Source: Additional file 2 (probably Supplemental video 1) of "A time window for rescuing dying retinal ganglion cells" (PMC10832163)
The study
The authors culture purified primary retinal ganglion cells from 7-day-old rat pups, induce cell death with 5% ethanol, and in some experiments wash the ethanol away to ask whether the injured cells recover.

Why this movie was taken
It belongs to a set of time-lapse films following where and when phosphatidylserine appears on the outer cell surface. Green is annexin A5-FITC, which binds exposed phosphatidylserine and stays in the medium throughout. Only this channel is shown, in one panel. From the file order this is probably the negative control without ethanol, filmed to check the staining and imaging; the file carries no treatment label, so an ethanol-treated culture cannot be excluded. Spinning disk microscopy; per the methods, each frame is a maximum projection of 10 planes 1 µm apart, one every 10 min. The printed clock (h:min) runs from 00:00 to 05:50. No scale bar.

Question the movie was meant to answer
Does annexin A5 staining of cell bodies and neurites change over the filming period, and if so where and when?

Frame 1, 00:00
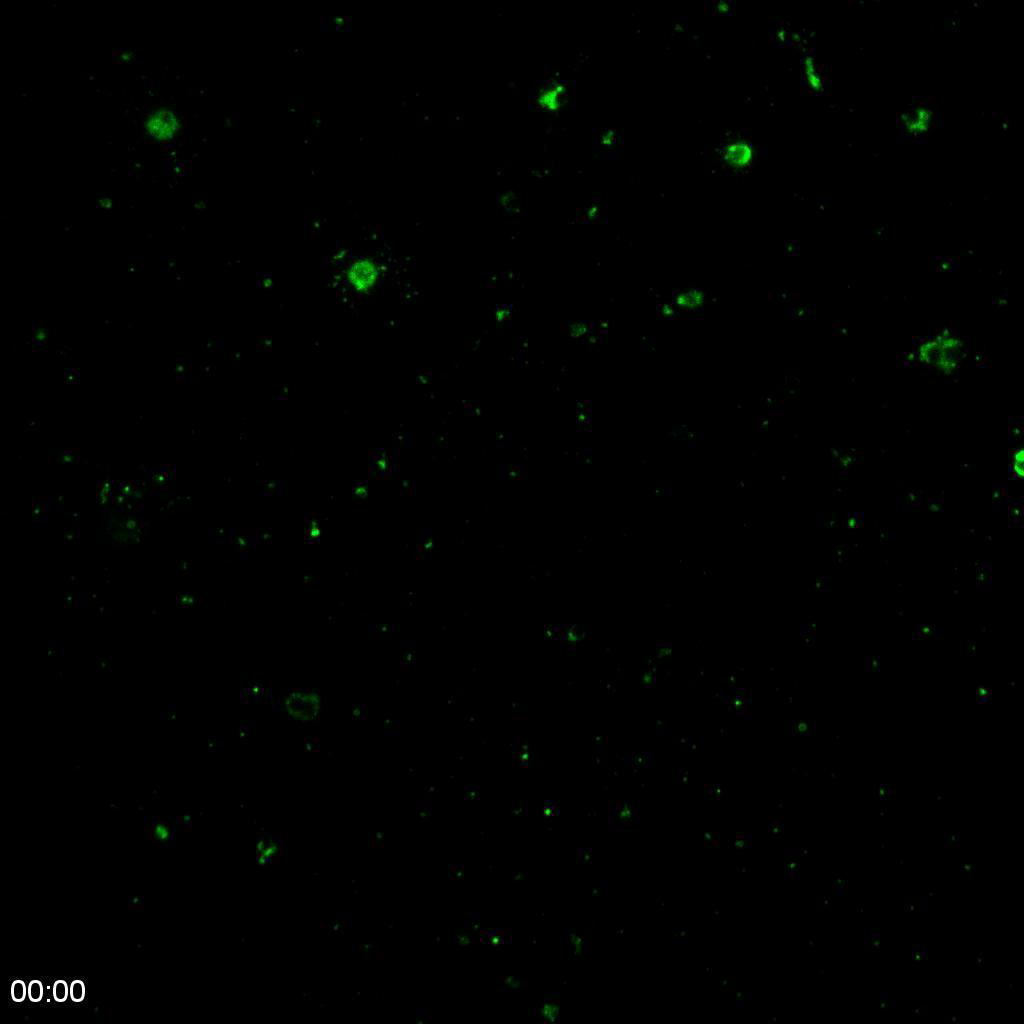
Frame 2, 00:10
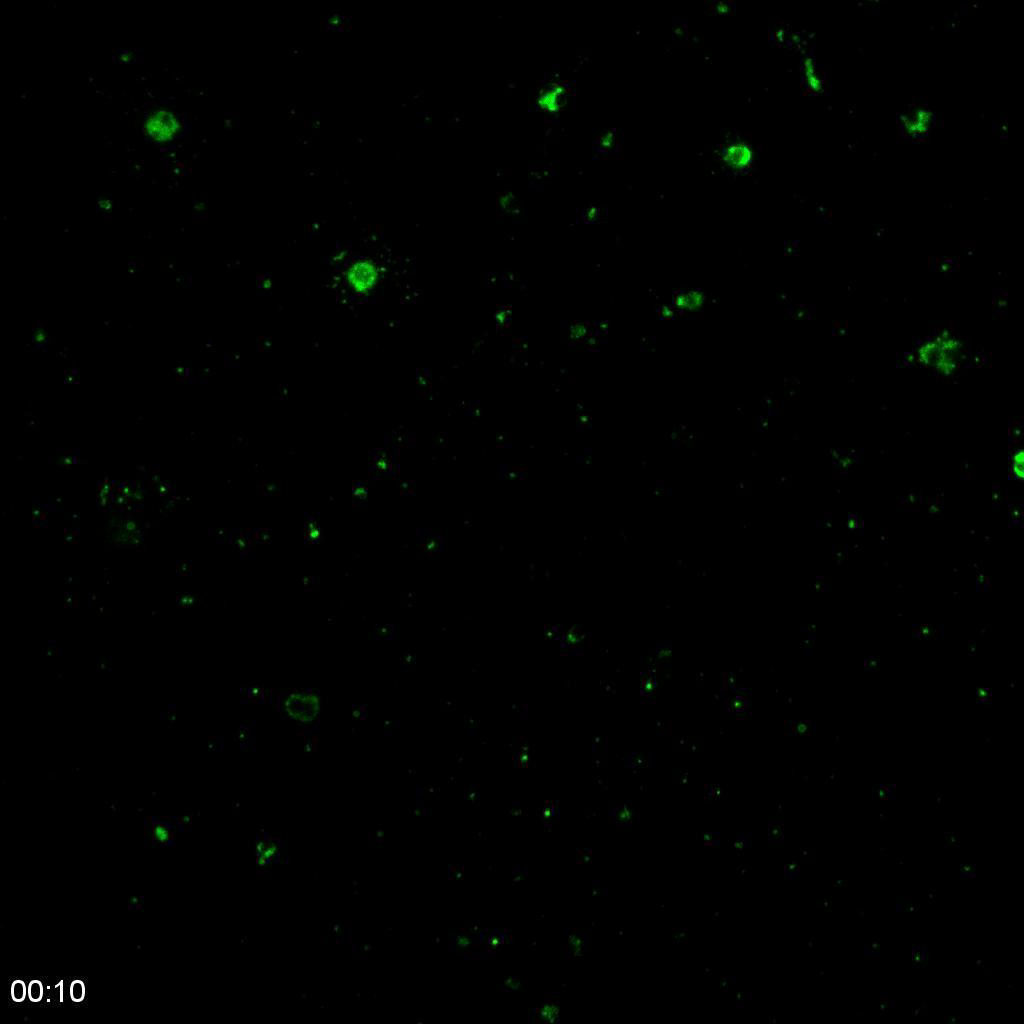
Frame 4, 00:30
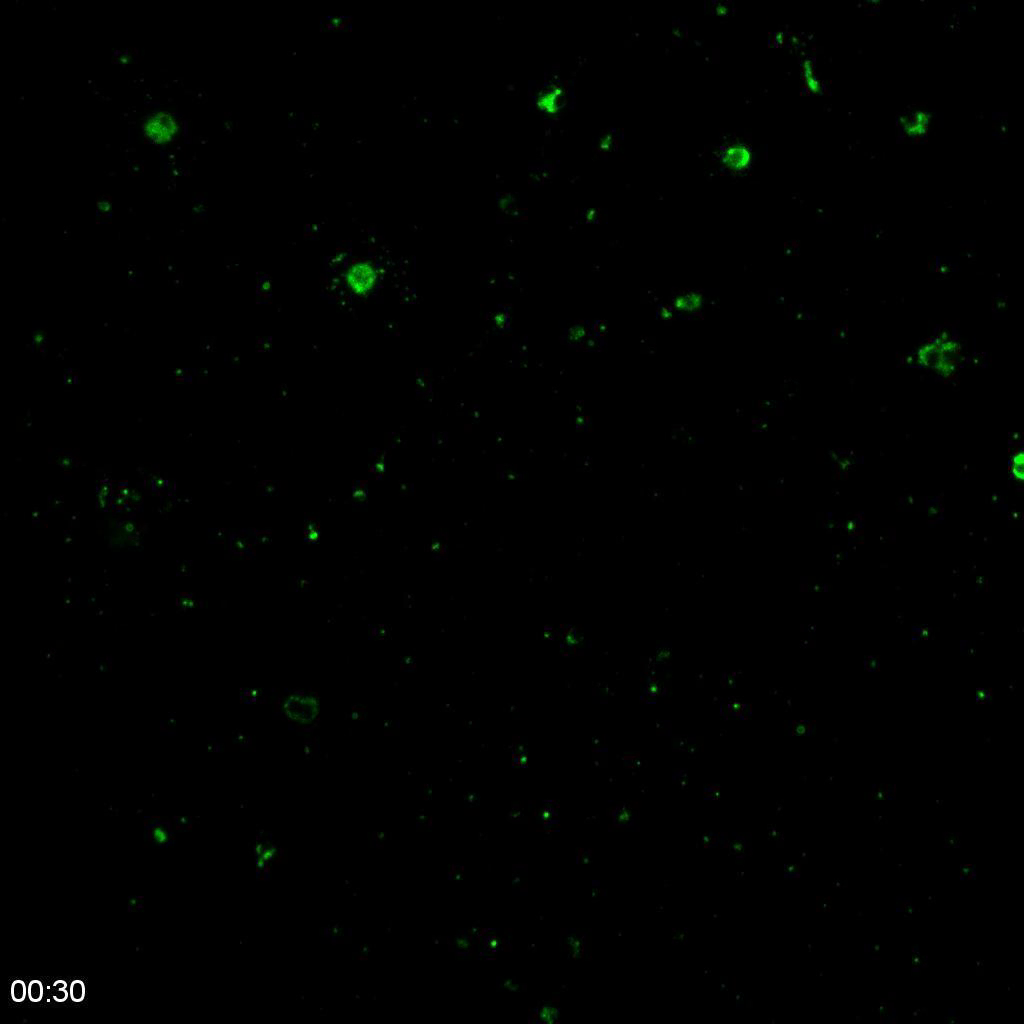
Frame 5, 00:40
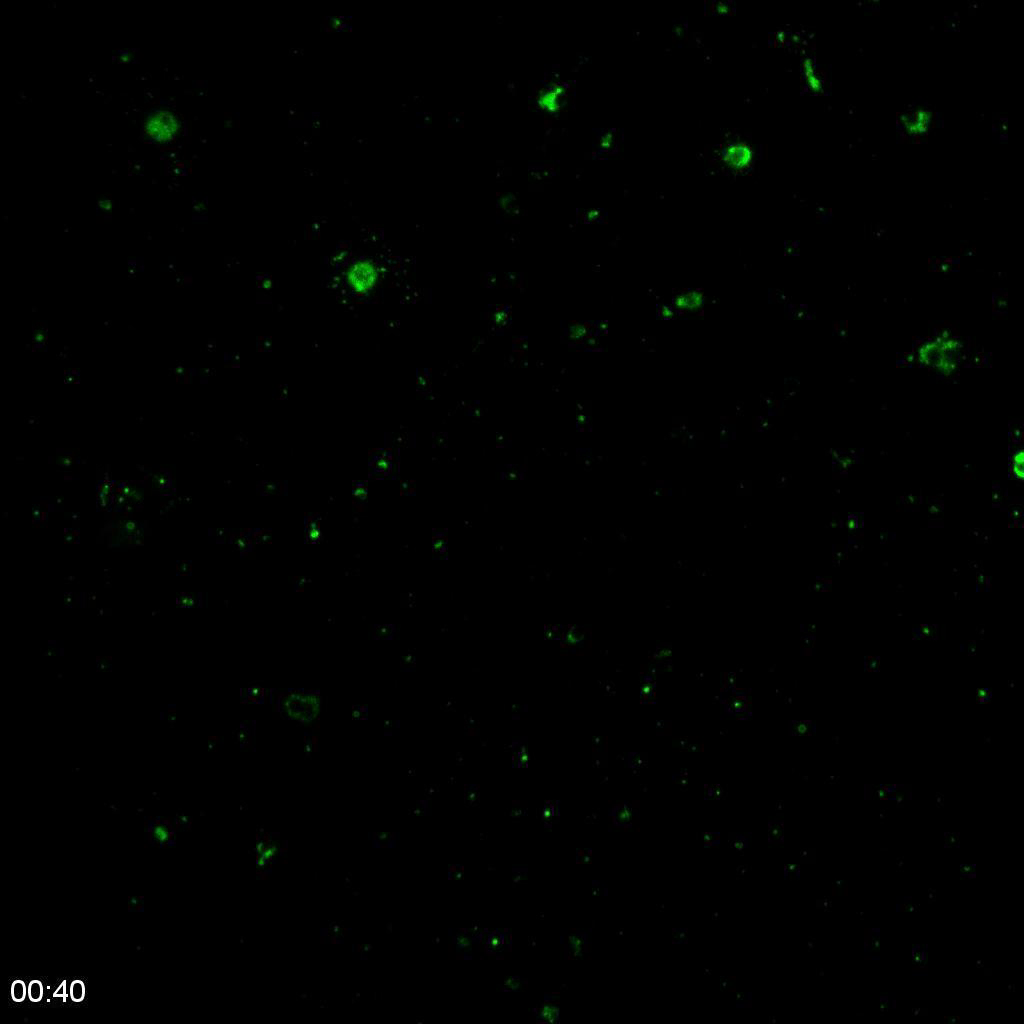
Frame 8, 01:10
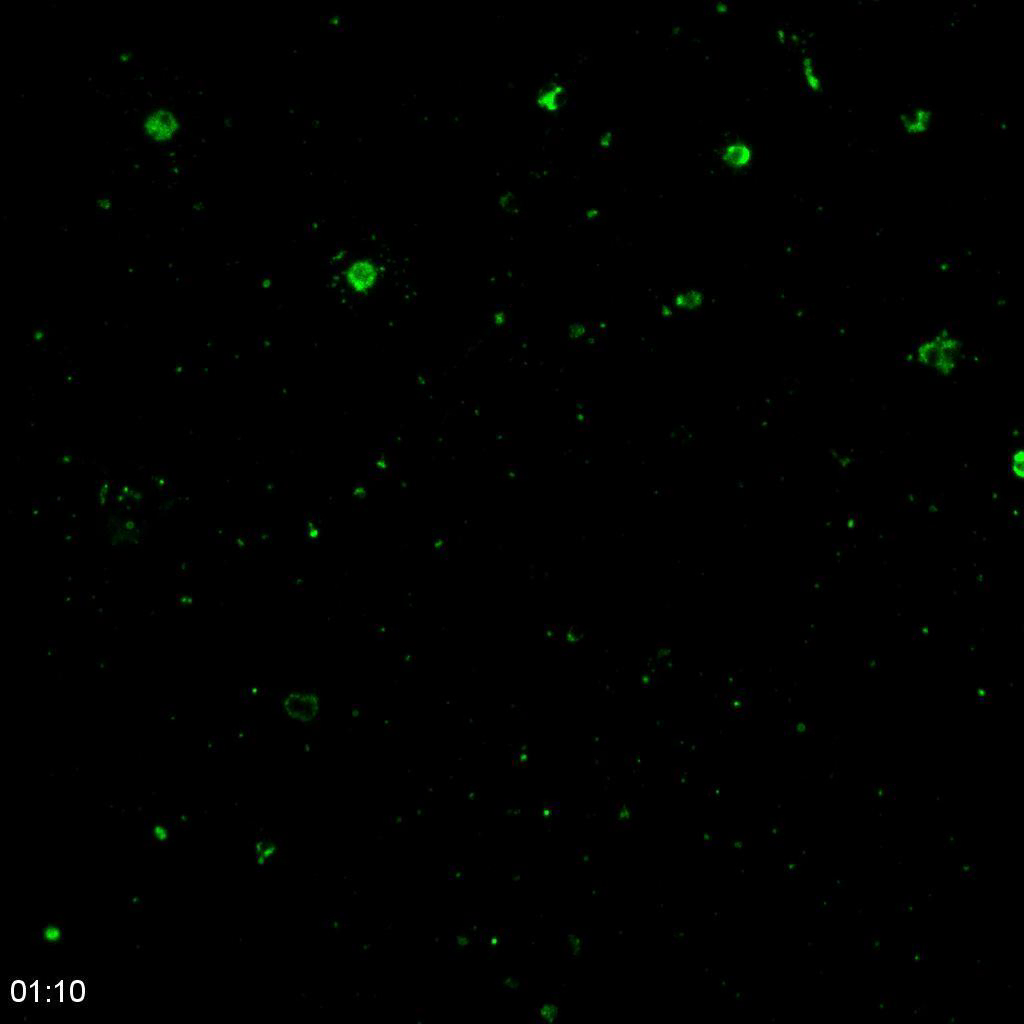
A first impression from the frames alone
A neuron's future thick process and a few spots on its soma bind annexin almost two hours before the cell turns positive. Seen: an elongated annexin-positive clump and a few puncta are present from 00:00 and stay nearly unchanged to 01:40. At 01:50 a soma-sized ring and faint neurites appear around them, and the clump joins the soma like its thick process. Inference: one short neurite segment may have held local, stable phosphatidylserine exposure for at least 100 minutes before the whole cell lost asymmetry. Such a segment would be a predictor of where death starts. Alternatives: older debris stuck to a healthy cell, or the remnant of a neighbour lying against it. In one companion film neurites are outlined before the soma, so the first reading is plausible but unproven.

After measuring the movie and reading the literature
Old annexin spots sit on a later-dying neuron
In an untreated dish, one retinal neuron that suddenly became dye-positive already had an unchanging dye-positive clump and a few spots on it for over an hour and a half; whether they were its own membrane or stuck debris cannot be told, and similar spots elsewhere did not show where death would begin.

The observation holds, in one cell. At the upper right an elongated annexin-positive clump and a few spots are present from 00:00 and stay constant to 01:40 (clump 28.5-30.1 in eleven frames). At 01:50 a soma ring, a thick process and faint neurites appear together around them, while neighbouring debris does not change. The soma later rounds and parts from the clump, which stays where it was. Figure 1A shows this field as the untreated control.

Whose membrane it is cannot be decided. The test needed is a membrane label or bright field at the clump, and the movie has neither. As a substitute I measured how far new process signal lies from the old clump. My first value, 2-2.6 px, was inflated by the tilt of the object; measured perpendicular it is about 1.5 px. Neurites compared with their own later staining show medians of 0.5-1.9 px with long tails, so the offset does not favour debris. The clump is as still as debris, but an attached process would be too.

I lean slightly to remnants or blebs lying against the cell, at about one in two. Clear corpse rings lie on later-staining neurites in MOESM3, and Fig. 3 shows annexin-positive granules beside the mitochondrial network of a living soma before ethanol. Exposure on the neuron's own process remains at about 38%.

The stronger idea, that such patches mark where death starts, does poorly. Three of six converting somas in three movies had significant earlier patches, two near the frame edge were borderline and one had none. In MOESM3 distant neurites convert 70-80 minutes before the spotted soma. A spotted soma-like patch in the main film never converted, and the Fig. 2A control neuron with a spot stays intact to 23 h. MOESM4 is the partial exception: soma lobes brightened for about 40 minutes first, though they had fluctuated earlier. In the main film the order is hidden within one 10-minute interval.

The paper shows the clump and does not discuss it or this control neuron's conversion; panel times and movie clock disagree. Baseline annexin staining of untreated rat retinal ganglion cells is published (PMC8448818). What is left as new is one followed example, with cause and consequence untested.

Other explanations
1. Stable local phosphatidylserine exposure on the neuron's own process (about 38%). FOR: geometry; offset within the own-neurite range; the left soma spot shifts by about 2.5 px and ends on the new soma edge; surface PS at baseline is published for most untreated rat RGCs (PMC8448818). AGAINST: no spread or brightening over 100 min, sharp ends, and one example only.
2. The patch predicts where or when death starts (about 8%, overlaps with 1). AGAINST: MOESM3 far neurites rise from 15.9 to 56.9 over frames 19-24 while unstained soma membrane stays at 6.4-8.1 until it reaches 35 at frame 26, 70-80 min later; 1 of 6 converters had no significant patch; a spotted soma-like patch did not convert. FOR: in MOESM4, a soma-first cell, the lobes brightened from frame 19 (77.8) to 23 (111.8) before the rest of the soma at 24; but they had fluctuated between 39 and 72, and far neurites rose by frames 22-23 too. In the main movie the order falls inside one 10-min interval.
3. Internalised annexin or autofluorescence (about 4%): possible for soma puncta, untestable here.
4. Imaging artefact (under 2%): excluded by fixed references.

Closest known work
Nearest, opened: PMC8448818. Same: postnatal rat RGCs, live annexin A5; most untreated RGCs already show surface PS, most in the cell body, attributed to handling; PS-rich blebs. Different: ionophore, 2 h, no follow-up of a baseline patch to later spontaneous death. What is left as new: one untreated RGC in which a sharply bounded, neurite-aligned patch is followed for 100 min into conversion.
PMC6214901 (opened). Same: PS can be confined to axon segments while the soma is negative, and is separable from degeneration. Different: DRG neurons with imposed local injury.
PMC6161320 (abstract only): living tau-filament neurons expose PS.
PMC5485076 (abstract only): PS-bearing membrane passes from dying to viable PC12 cells, relevant to foreign membrane.
Almasieh 2017 (cited in PMC8448818; not found; not opened): PS wave from an axonal injury.

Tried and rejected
Lateral offset as evidence for debris: rejected after a control, since own neurites give similar or larger offsets; the 2-2.6 px value was a projection effect. Spot movement as proof of attachment: rejected, because isolated puncta move as much. Chance overlap: p from 0.0008 to 0.027 for the three main cells, but the masks also count clear corpse rings, so overlap cannot show ownership. Gain, focus, drift or repeated-frame artefact: rejected. Patch as predictor of onset site: against in MOESM3, ambiguous in MOESM4, unresolved in the main movie.

